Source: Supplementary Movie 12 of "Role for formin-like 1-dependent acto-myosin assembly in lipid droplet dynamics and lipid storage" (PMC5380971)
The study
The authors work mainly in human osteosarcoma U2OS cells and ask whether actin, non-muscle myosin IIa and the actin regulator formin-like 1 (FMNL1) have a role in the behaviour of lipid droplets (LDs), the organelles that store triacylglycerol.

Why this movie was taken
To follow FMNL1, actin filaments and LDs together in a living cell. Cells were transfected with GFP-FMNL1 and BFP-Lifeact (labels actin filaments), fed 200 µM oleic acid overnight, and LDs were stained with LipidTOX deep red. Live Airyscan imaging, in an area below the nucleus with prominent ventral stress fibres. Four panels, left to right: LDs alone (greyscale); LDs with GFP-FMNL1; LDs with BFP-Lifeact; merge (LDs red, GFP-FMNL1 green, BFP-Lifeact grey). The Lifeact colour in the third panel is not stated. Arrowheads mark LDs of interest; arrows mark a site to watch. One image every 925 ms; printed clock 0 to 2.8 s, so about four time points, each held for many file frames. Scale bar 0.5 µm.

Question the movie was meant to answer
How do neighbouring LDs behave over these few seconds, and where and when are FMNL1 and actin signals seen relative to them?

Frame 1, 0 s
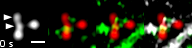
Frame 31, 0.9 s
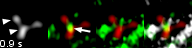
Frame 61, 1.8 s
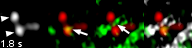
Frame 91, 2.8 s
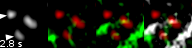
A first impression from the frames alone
Possible partner switch: the middle LD may leave the chain and end up with the fourth LD, so the lower arrowed LD may not be the same LD throughout. Seen: at 0 s there are three LDs in the chain and one apart. At 0.9 s the middle region shifts toward the fourth LD and becomes bridged to it. At 1.8 s the fourth LD has an extra lobe facing the hub. At 2.8 s the lower arrowed body lies close to where the end LD lay at 0 s, and the fourth body is long enough to hold two LDs. Inference: one contact may have been exchanged for another, so the event would be separation plus re-association, not simple dissociation. This changes which junction FMNL1 and actin acted on. Fusion of the middle and end LDs explains the count of three equally well.

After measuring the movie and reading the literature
Did a lipid droplet swap partners? Unresolved
In a four-image movie of fat droplets in a human cell, dye signal shifts in the last second from a central droplet group to a neighbour, as if one droplet had changed partners, but droplets moving in and out of focus could look much the same.

The test that would settle this, following each droplet in three dimensions, cannot be run: the movie is one event in four single-plane images. The test for a resolved second droplet in the long body did not support it. Two cores fit slightly better than one ellipse, but there is no dip, and the same fit also splits the short lower body and 4 of 4 tested Movie 10 bodies with no visible newcomer.

What is seen is as the reader described. At 0 s there is a chain of upper, middle and end droplets and a separate round fourth one. At 0.9 s the middle core has shifted about 0.18 um, mostly towards the fourth, and a faint bridge appears. At 1.8 s the fourth body has a lobe facing the hub. At 2.8 s the lower body lies 0.04 um from where the end droplet began, and the other body is long. The stress fibre has not moved.

For a partner switch, the dye distribution is the best evidence. In the last step about 8k of signal leaves the hub and appears in the fourth body, with a steady total over three images (21.9k). The final ratio (0.79) is near the switch prediction (0.94) and far from no switch (-0.76). The change exceeds 19 of 19 paired steps in Movies 10 and 11, although these are one cluster.

Against it, the fourth body fell 2.7-fold and returned to its starting signal, the total nearly halved in the first step, and the upper droplet varied 1.8-fold. The ratio of upper to fourth body also changed by 1.18 in the last step. The fourth body lengthened before the hub lost a core. A switch needs a 0.43 um jump in 0.9 s. FMNL1 and actin do not identify the middle droplet at the end. No switch was demonstrated in 0 of 5 other movies, of which two could not be judged at single-droplet level.

Fusion of middle and end droplets is weaker than the reader allowed, since the lower body ends dimmest.

The paper reads the event as dissociation and profiles the two arrowed bodies. It reports alternating associations (Fig. 3a) and reassociation (Supplementary Fig. 6), so a switch would be a new case of known behaviour. What would be new is only the identity of the lower droplet in Fig. 5c. My estimate is tumbling and focus 45%, switch 40%, the rest fusion or bridge transfer. No claim is made about cause, or beyond this event.

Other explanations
1. Partner switch, about 40%: M leaves between 1.8 and 2.8 s and ends beside F, leaving E as the lower body. FOR: final ln ratio 0.79, predicted 0.94 with transfer of M's share and -0.76 without (from 1.8 s); lower body lies at E's start; hub-plus-F total steady for three images. Likelihood ratio for this step about 5 to 50 with noise SD 0.55-0.8, higher with the narrower calibration, falling to 3-17 from 0 s; it assumes independent noise and does not remove the focus rival. AGAINST: predicted value from 0 s is only 0.30; total fell from 40.8k to 22.0k in the first step; M would jump 12 px, 0.43 um, in 0.9 s, further than any other step; two-core test not specific. Transfer already by 1.8 s is disfavoured: observed ratio -0.76, predicted +0.78 with and -1.16 without.
2. M and E fuse, about 5%: FOR three final bodies and a compact hub at 1.8 s. AGAINST: the lower body is the dimmest (6.8k) and narrow (sigma 2.06 px), unless defocused. So fusion is less favoured than 'equally well'.
3. Lipid or dye passage along the bridge, scan smear or Airyscan processing, about 10%: FOR bridges and teardrops here and in Movies 8, 10, 11. Not testable in processed 8-bit images.
Stage drift: rejected.

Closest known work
PMC5380971 (source, opened in passages and figures): nearest. Same event, and alternating associations and reassociation in the same cell type. Left as new, if real: one LD leaving one neighbour and joining another within about 1 s at an FMNL1/actin site, and doubt about which LD is the lower one in Fig. 5c.
PMC3692517 (opened, passages): live Plin1 LD clusters fragment and reaggregate; population scale, no single-LD partner exchange in passages read.
PMC3009727 (opened, passages): LDs that look fused in projection can be separate in single planes, so persistence and a z check are required; supports caution about the fusion rival; no partner switching in passages read.
PMC10582609 (search result only, not opened): reversible LD-mitochondria contacts.

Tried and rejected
First 1.8 s fit was contaminated by drawn arrows; redone on an arrow-free minimum of panels. Two-core fitting as proof of two LDs: fails its control. It recovers M+E at 0 s, but shows no dip there either along the fitted line, so 'no dip' also does not prove a single LD. Intensity as a conserved tag: fails over 0 to 0.9 s. Calibration from Movies 10 and 11 is one cluster, with two Movie 11 time points dropped for merged or contaminated segmentation and one end point not used; Movie 10 alone has SD 0.52, Movie 11 0.29. FMNL1/Lifeact as identity tags: not decisive. Automated exchange search in Movie 4: discarded, it tracked captions. Six literature searches found no LD partner-exchange paper.

